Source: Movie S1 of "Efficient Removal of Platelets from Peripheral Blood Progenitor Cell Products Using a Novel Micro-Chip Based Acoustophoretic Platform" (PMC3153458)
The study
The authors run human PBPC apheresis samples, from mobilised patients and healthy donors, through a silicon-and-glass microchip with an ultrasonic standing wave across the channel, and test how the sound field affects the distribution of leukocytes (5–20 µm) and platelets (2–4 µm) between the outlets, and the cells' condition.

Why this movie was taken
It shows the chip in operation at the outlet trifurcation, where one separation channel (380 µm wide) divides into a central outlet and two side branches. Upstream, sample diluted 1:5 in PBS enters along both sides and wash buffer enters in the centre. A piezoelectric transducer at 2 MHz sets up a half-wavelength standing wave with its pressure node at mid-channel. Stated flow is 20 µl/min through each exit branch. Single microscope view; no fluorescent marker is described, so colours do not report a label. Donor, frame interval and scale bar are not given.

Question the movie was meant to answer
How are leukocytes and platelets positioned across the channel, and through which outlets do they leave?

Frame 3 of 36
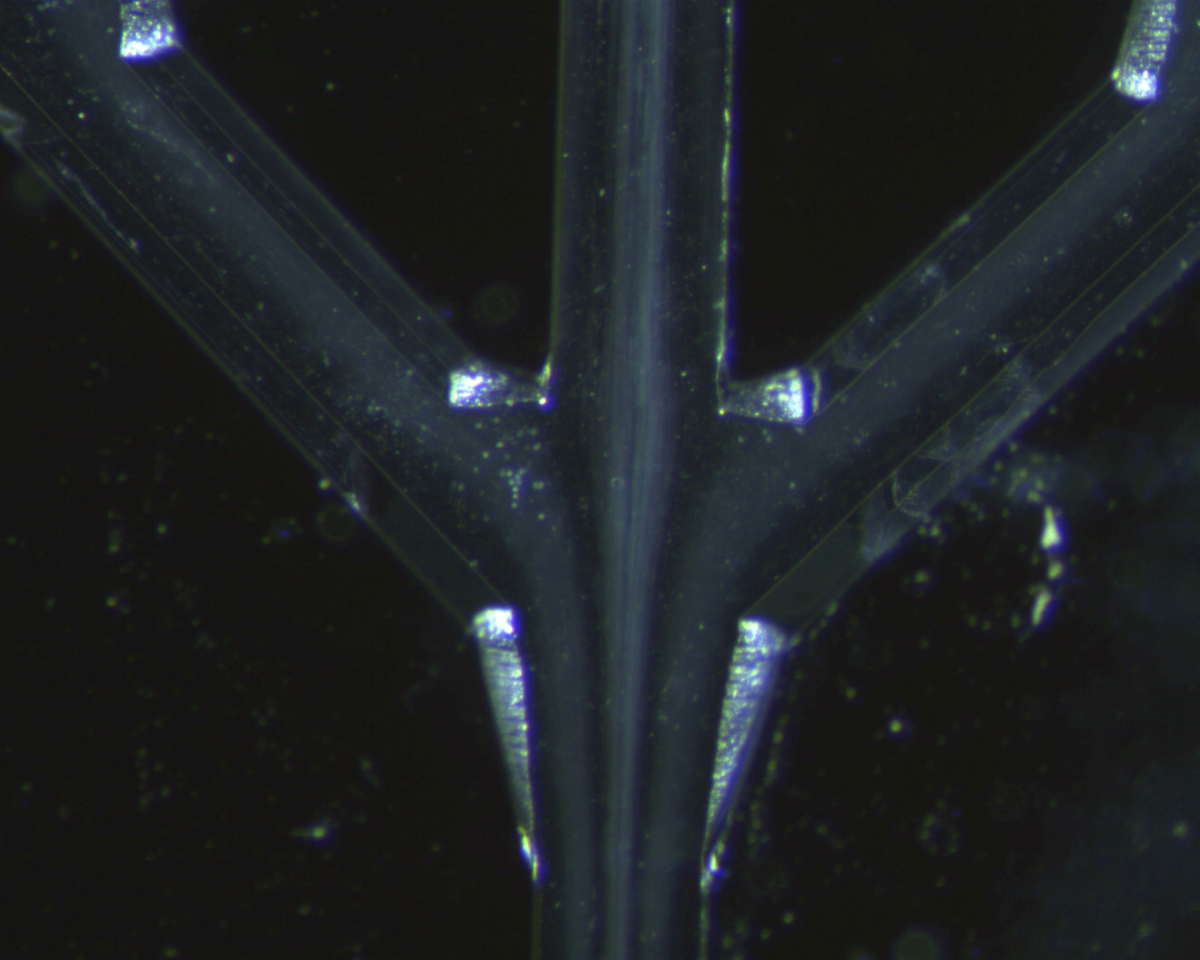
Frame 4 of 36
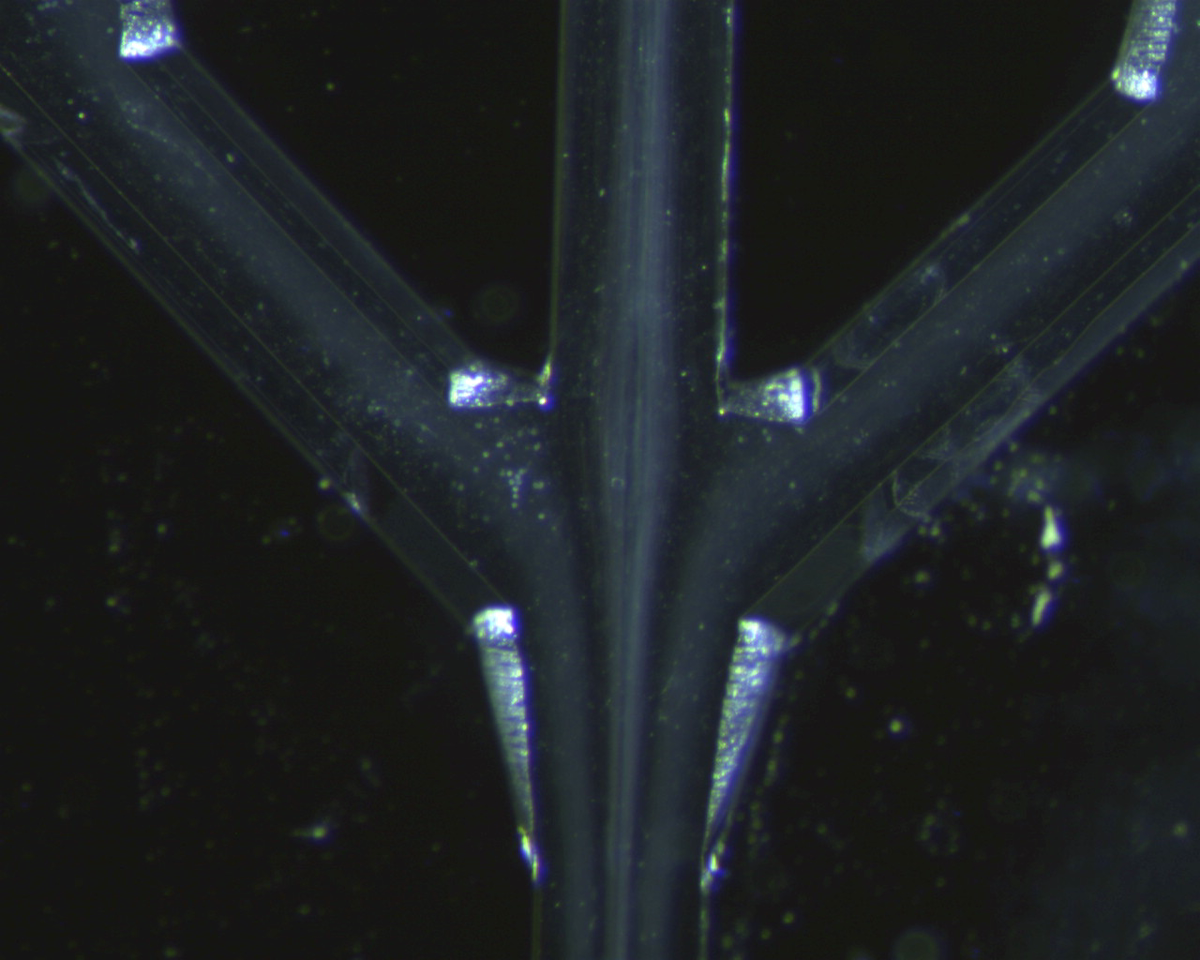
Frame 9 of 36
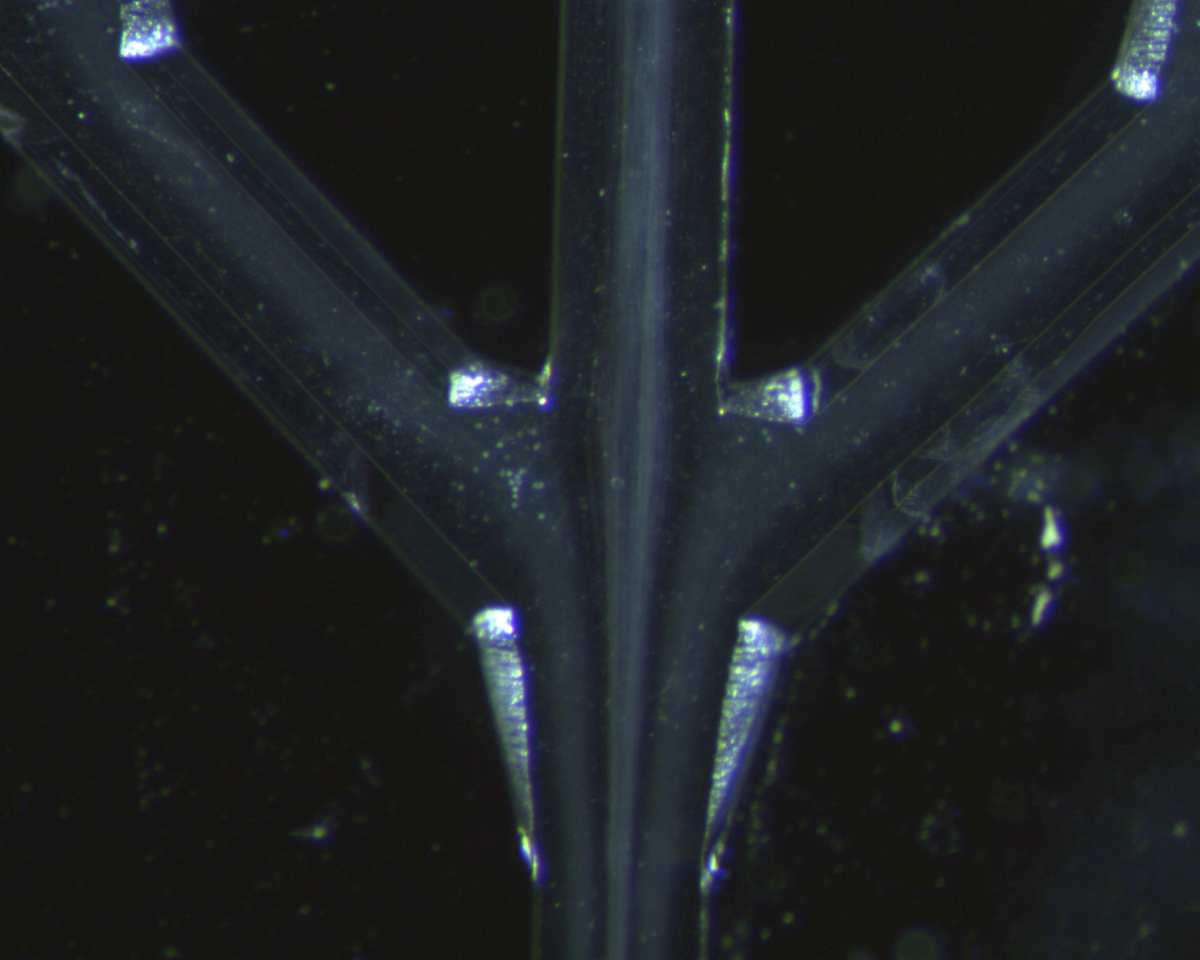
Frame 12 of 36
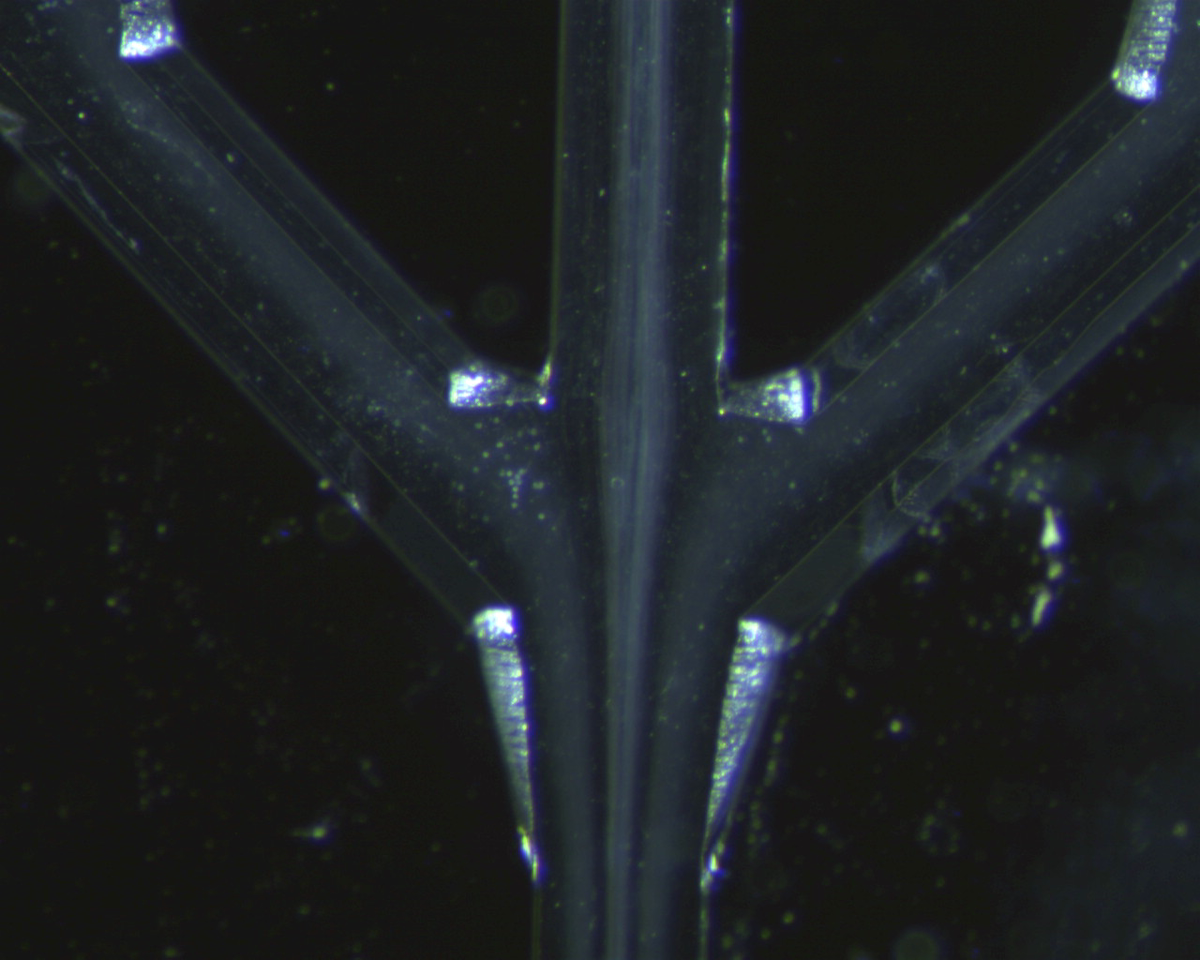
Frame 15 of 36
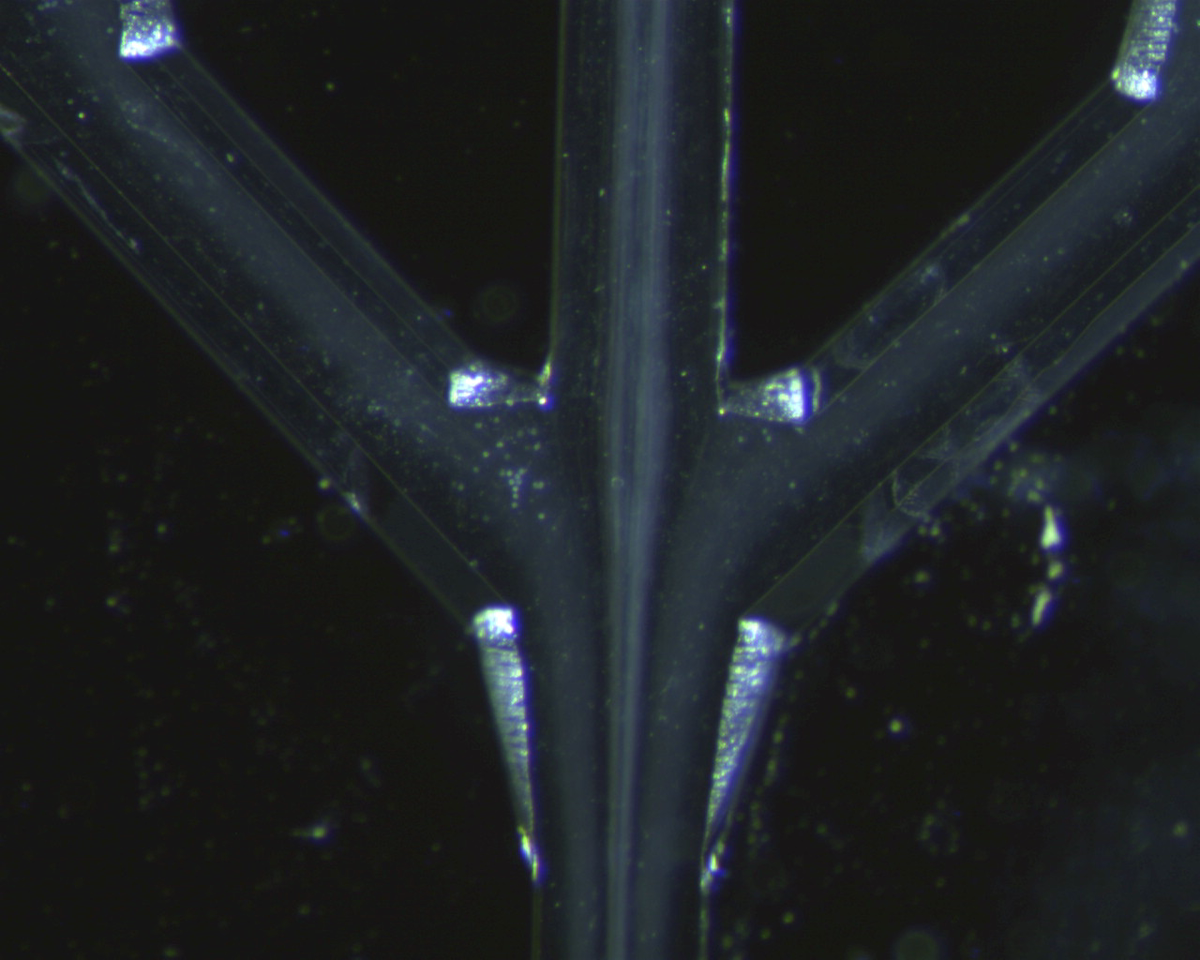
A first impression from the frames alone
Lateral cells, probably platelets, enter the central outlet in two-sided pulses that may be roughly periodic. Seen: a faint smooth haze along both central-outlet walls rises and falls on the two sides together (about frames 2-3, 10-12, 16-17, 20-21, 24-25, 28-30). At least one clearing (frames 17-18) passes from junction to outlet, so the change appears carried by flow and is not a lighting change. From about frame 10 the pulses recur every 4-6 frames. Inference: the dividing streamlines lie just at the inner edges of the lateral streams, so a small oscillation repeatedly sends platelets out with the leukocytes. Shared timing suggests a common cause, such as stepping of the pump, a varying flow split, or modulated acoustic force. The midline stream does not clearly narrow or widen with the pulses, which gives no support to a large change in force. If real, residual platelets in the product would be partly a flow-stability problem and not only a limit of size-dependent migration. Weak points: low contrast, few cycles, unknown frame interval and possible frame subsampling.

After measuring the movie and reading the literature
Platelet-side streams leak into centre in pulses
In one movie of a cell-sorting chip, faint pulses of material from the two outer streams enter the central outlet on both sides together (7 of 7 pulses), and the edges of those streams are already wavering before the fork; unsteady pumping is the likely but untested cause.

What could not be tested comes first. This is one movie of 36 frames, with no control, no time base, no pump or transducer record and no cell marker. And one test came out against the upstream reading: matching individual pulses, an upstream peak precedes the outlet pulse in 4 of 6 cases, no better than chance (p=0.30).

The chip should send leukocytes out through the centre while platelets, which respond less to sound, stay lateral. The first reader saw a faint haze along both walls of the central outlet that comes and goes. It is real. Seven pulses are found in the lower outlet, one very weak; all 7 appear on both walls within a frame, and all 7 reach the upper outlet within two frames. The two walls correlate at r=0.75 (p=0.0001), more strongly in the first half of the movie than the second (0.83 and 0.48). Silicon beside the channel is flat by comparison.

The reader left the cause open between pump, flow split and sound. The continuous signal narrows this. The inner edges of both lateral streams already fluctuate together in the main channel, down to the bottom of the view, and the lag grows smoothly with distance: about 1.5 frames to the outlet entrance and 2.5-2.8 to its top, with bootstrap ranges that exclude zero. The upstream edge predicts 73% of outlet variance on the right but only 36% on the left, and the residuals still agree (r=0.46). So much of the change is carried from upstream, but a varying split at the fork may add.

The inner flanks move most and the outer flanks hardly at all, while the upstream midline keeps its width and position, although its brightness follows the edges (r=0.57). A changing wash-to-sample ratio fits best. It is plausible because sample flow is only the difference between 60 µl/min withdrawn and 40 infused, and both side inlets share one feed. This cause is inferred. Rough periodicity is not established (p=0.055-0.39). That the haze is platelets follows only from its lateral origin.

All the paper's figures and tables were opened. They give pooled leakage only, and nothing read mentions pulsation. Elsewhere, syringe pumps disturb co-flow interfaces, and pump pulsation spills cells into the wrong outlet of an acoustophoresis chip. So this is a new case of a known engineering problem. Its modest value is a hint, unquantified, that some carry-over comes in bursts and might be reduced by steadier pumping.

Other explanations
1. Outlet split varying at the fork. For: after removing the carried signal, left and right residuals still correlate at 0.46, and 27% (right) to 64% (left) of outlet variance is not explained; pulse matching fails in 2 of 6. Against: edges fluctuate coherently to y=930, before the fork, and lead. As main cause 0.15; as a contributor, quite possible.
2. Modulated acoustic force. For: symmetric by nature, mid-lobe also responds (0.5-0.74), and upstream midline peak brightness follows the edges at lag 0 (r=0.57). Against: upstream midline width and centre do not (|r|<=0.31); though in the outlet, midline width correlates about -0.5 with the haze, which any flow or force change could give. 0.15.
3. Patchy platelets in the shared feed. For: symmetric. Against: outer halves of the lobes hardly follow the inner halves (r=0.26, -0.01). 0.08.
4. Lighting, glare or compression. Silicon correlates with the haze at r 0.5-0.6 in one patch but with tiny amplitude, and this cannot make a growing lag. 0.02.

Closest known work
Nearest: PMC12824985 (opened), a 2026 acoustophoresis plasma chip where, without dampeners, periodic pump fluctuations make focused cells spill into the side outlet. Same: flow pulsation causes cells to cross to the wrong outlet at a sound-sorting junction. Differs: peristaltic pumps, whole blood, outward spill; no left-right or travel-lag measurement in the passages read.
PMC5378403 (opened): commercial syringe pump gives periodic fluctuation of a two-stream interface, removed by pressure feedback; no sorting.
PMC7231304 (opened): stepper-motor flow fluctuation in syringe pumps, 5-25 µl/min; no sorting.
PMC7142492 (opened): deliberately pulsed co-flow moves the interface.
PMC8518319 (keyword look only): no match.
Left as new: only the case itself, inward two-sided carry-over in a syringe-pumped platelet-removal chip, measured in one movie with the edge fluctuation traced to before the fork.

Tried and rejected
Pulse-by-pulse upstream matching: no better than chance (4 of 6, p=0.30). Periodicity: not above AR(1) noise. Splices or duplicates: none. Lighting: rejected by silicon amplitude and travelling lag. Automatic edge-finding failed at the lowest rows; replaced with fixed positions chosen by best correlation, which favours high r. Threshold width at y=880-950 unreliable. Strips placed on the lobe peaks rather than inner edges (upL, upR) showed no left-right link (r=-0.04) and little relation to the junction, consistent with edge motion but not proof of it. Platelet dose: wall strips average 2.6-3.1 grey above their 5th percentile; grey level is not a count, so no fraction is claimed. Frame interval unknown; aliasing possible.

